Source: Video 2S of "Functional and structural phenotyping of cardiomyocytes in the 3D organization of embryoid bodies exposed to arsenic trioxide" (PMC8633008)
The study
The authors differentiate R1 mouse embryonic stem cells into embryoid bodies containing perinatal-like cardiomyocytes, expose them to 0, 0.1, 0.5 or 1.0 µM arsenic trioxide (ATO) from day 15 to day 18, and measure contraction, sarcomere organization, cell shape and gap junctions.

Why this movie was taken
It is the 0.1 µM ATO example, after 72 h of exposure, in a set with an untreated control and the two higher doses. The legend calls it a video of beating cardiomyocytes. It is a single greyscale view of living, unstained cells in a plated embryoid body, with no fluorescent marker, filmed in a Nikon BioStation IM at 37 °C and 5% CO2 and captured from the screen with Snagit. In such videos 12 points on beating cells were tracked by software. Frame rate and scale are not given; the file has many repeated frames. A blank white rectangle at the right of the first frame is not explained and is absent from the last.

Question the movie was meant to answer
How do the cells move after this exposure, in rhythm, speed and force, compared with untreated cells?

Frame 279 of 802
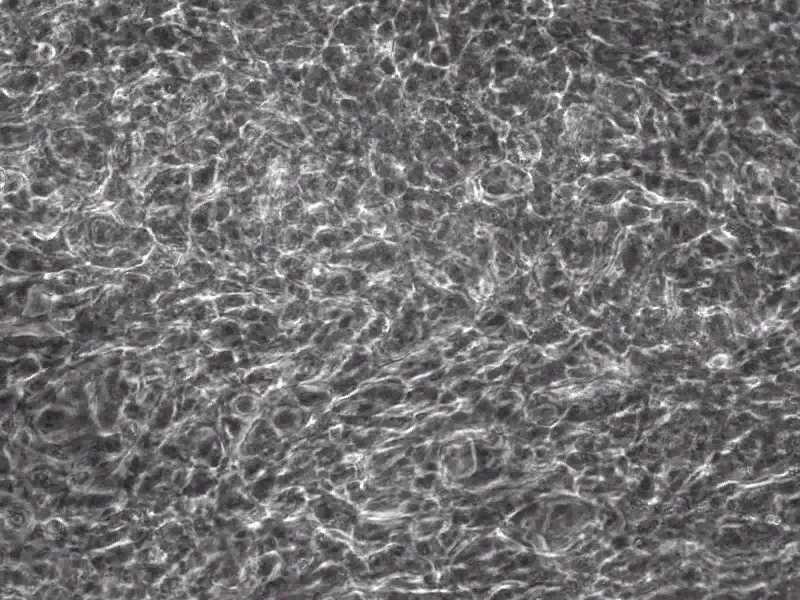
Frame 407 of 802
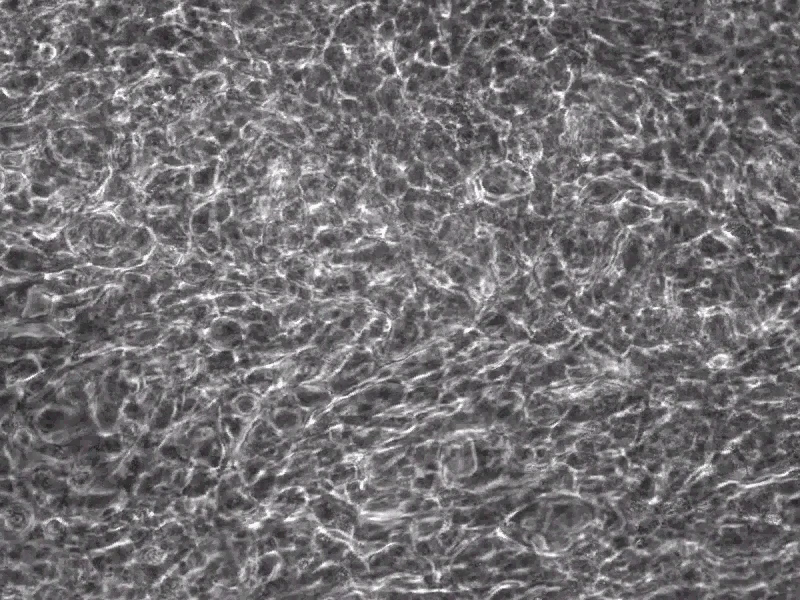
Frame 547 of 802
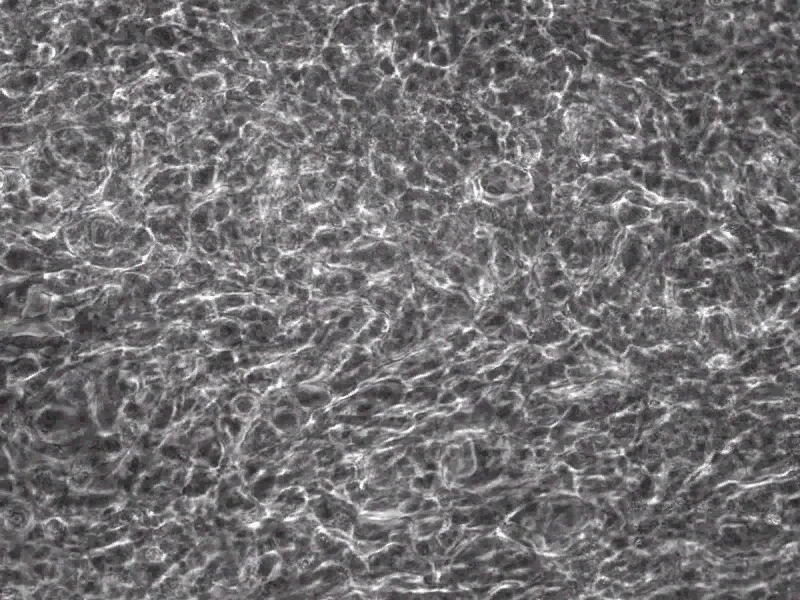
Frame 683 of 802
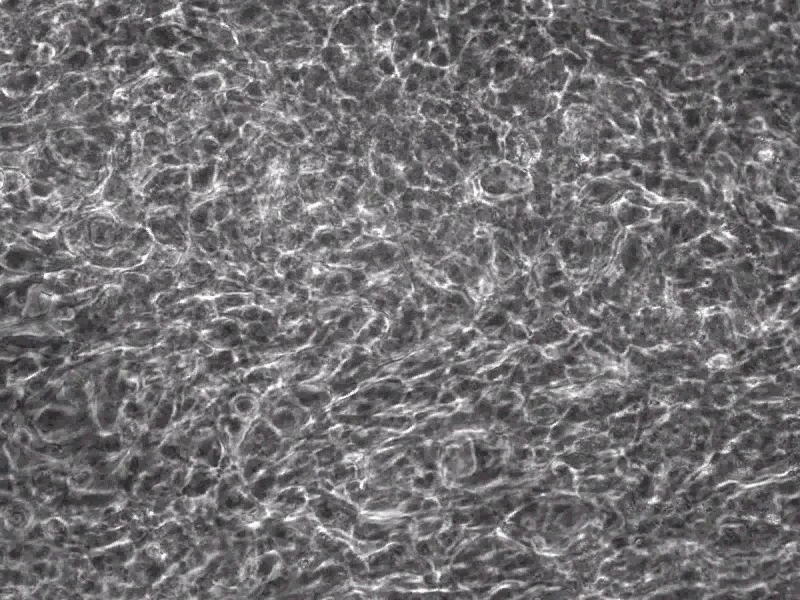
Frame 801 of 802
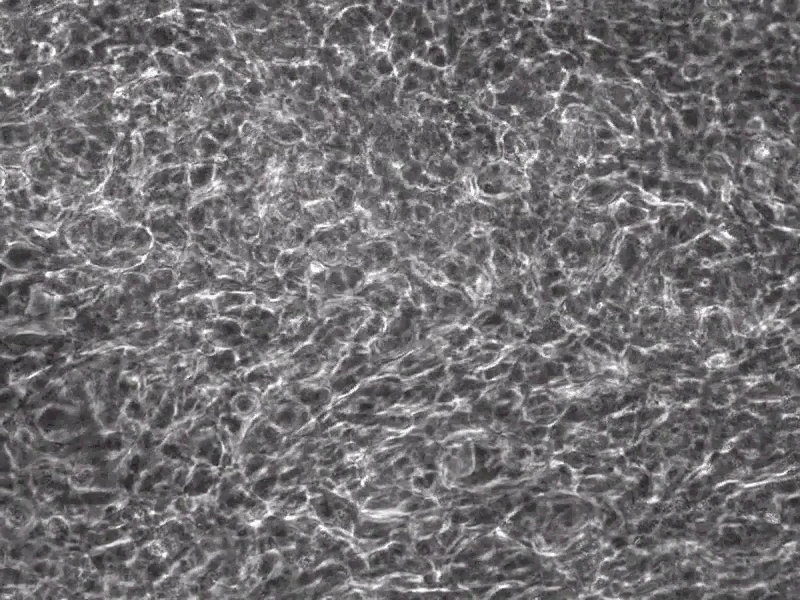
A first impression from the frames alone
A long run of small captured beats: near phase lock with the camera, or real waning of contraction. Seen: the regular ticks nearly vanish from the kymograph between about frames 440 and 570, with an isolated tick near the middle, then return strongly. The notes put this down to missed peaks, with timing preserved. Inference: missing the peak on many successive beats requires the beat interval to lie very close to a whole multiple of the true camera interval, with only slow phase drift. That would mean an unusually steady pacemaker. If the true sampling is not near-commensurate, the explanation fails and a temporary fall in contraction amplitude or reach becomes plausible. The two readings have opposite meanings for an arsenic effect.

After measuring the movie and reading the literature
Weak-looking heartbeats were just caught off-peak
For about fourteen beats the arsenic-treated heart-cell sheet seems to barely twitch, but the nine beats that can be sized from their images follow the full-size motion cycle and were caught off-peak, while the other five cannot be sized and no peak itself could be viewed.

The question is whether a sheet of mouse heart cells exposed to 0.1 µM arsenic trioxide contracted more weakly for about fourteen beats, or whether full contractions were not photographed at their peak. The decisive check, looking at the even-numbered file frames, cannot be run because only odd ones are decoded. Indirect evidence favours missed peaks.

The fading is real as an appearance. Beats continue every 8-10 file frames, but their largest captured image is usually small, with frame 501 the exception. Eleven of 13 detected beats fall below 13 grey levels, against a quarter elsewhere. That clustering is only moderately unusual (p about 0.02-0.06 at that threshold).

Contraction here is not a simple there-and-back movement. Regions lead and lag, so displacement travels round an open loop from early rise through peak to late relaxation. A weaker beat would trace a smaller loop. All 18 moving images in the stretch fit the full-size loop. This is not equally informative everywhere: 10 of 18 individually exclude a beat of 0.8 size, only 4 exclude 0.9, and one of the 10 is near rest. I count 9 of 14 beats as sized and full; 5 cannot be sized. Pooled, the scale is 1.00 (0.98-1.02 for the informative images), and planted shrinkage is recovered. Motion at the right edge is 0.96-0.97 of prediction, no lower than at the centre.

Steps between images explain the missing tops. Successive decoded images advance by one or two image intervals, and two-step jumps equal the one-step map applied twice within 3 ± 8 degrees. In the stretch 0 of 12 advances are one-step. Rising images are followed by a peak image 0 of 11 times, against 13 of 36 outside. An intermediate image near full peak is inferred, not seen. Four advances require three or more images in two file frames, so the uploaded file may itself skip images; the share due to decoding is untested.

The reader's phase-lock idea is right in kind, since several beats repeat the same phase. An unusually steady pacemaker is not shown: the period in file frames shifts between stretches and no constant image rate could be recovered.

One of three other movies, 0.5 µM, has a similar run with a cruder full-size fit; the control has none, and 1.0 µM could not be tested. With one movie per dose, this says nothing for or against a dose effect in general.

The source paper's contraction figure gives averages only, and the passages and supplements read add no trace or frame rate. That low frame rates limit beat measurement is already published. The modest lesson is not to read beat-by-beat strength from the tallest image in these files.

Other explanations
1. Real uniform waning (about 2%). For: smaller captured peaks. Against: 9 of 14 beats sized above 0.8; pooled scale 1.00.
2. Weakening confined to some of the 5 beats that cannot be sized (about 3%). For: they are untested. Against: their neighbours are full size and their images also fit the full loop where measured (519 was not tested).
3. Beats truncated only at the top (about 2%). For: the top of the loop (about 125-275 degrees) is unsampled in 447-563. Against: falling images arrive at the phase predicted from full beats (5 of 5 two-step pairs).
4. Fading only at the right edge (about 1%). For: matched-phase motion there is 0.96-0.97 of prediction. Against: centre and bottom are the same, 0.96-0.97.
5. The reader's lock of an unusually steady pacemaker to the camera. Partly true: beats 455, 473, 537 and 545 have rise images at 34-38 degrees. But the period in file frames differs between stretches (9.05, 8.52, 8.94, 8.42) and no constant image rate was recoverable, so steadiness is not shown.
6. Focus or bleaching. Against: abrupt recovery at 573 to the same loop.

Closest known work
Nearest, opened in passages: PMC5968354, sinoatrial video at about 2 Hz, says 30 Hz video limits beat-interval accuracy and uses 1,000 fps. Same: sampling limit on beat measurement. Differs: timing, not a false run of weak beats. PMC5754453: higher frame rate gives more accurate motion and amplitude readings; human cells. PMC4597215: same group's earlier ATO study, average kinematics. PMC4312577: marker-tracking method; no frame rate in the passages returned. PMC5805275 (listing only). What is left as new: only the diagnosis of this stretch of this file.

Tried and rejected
Folding on file-frame time: poor (0.41-1.41). Constant image rate: best value varied 0.59-0.98 images per file frame, so no global clock model. Counting held frames: not possible at every-second-frame decoding (145-147 exact, 433-437 near). Even frames: not available. My earlier statement that a 10% weakening would be seen holds only pooled; single images exclude 0.9 in 4 of 18. Unmatched residual beyond three components looked doubled in the window (0.20 against 0.10); matched for phase and size it is ordinary (1.02), though 511 is 1.53. The loop test in other movies is cruder (noise about 1.5; planted 0.8 in the control returned 0.7).

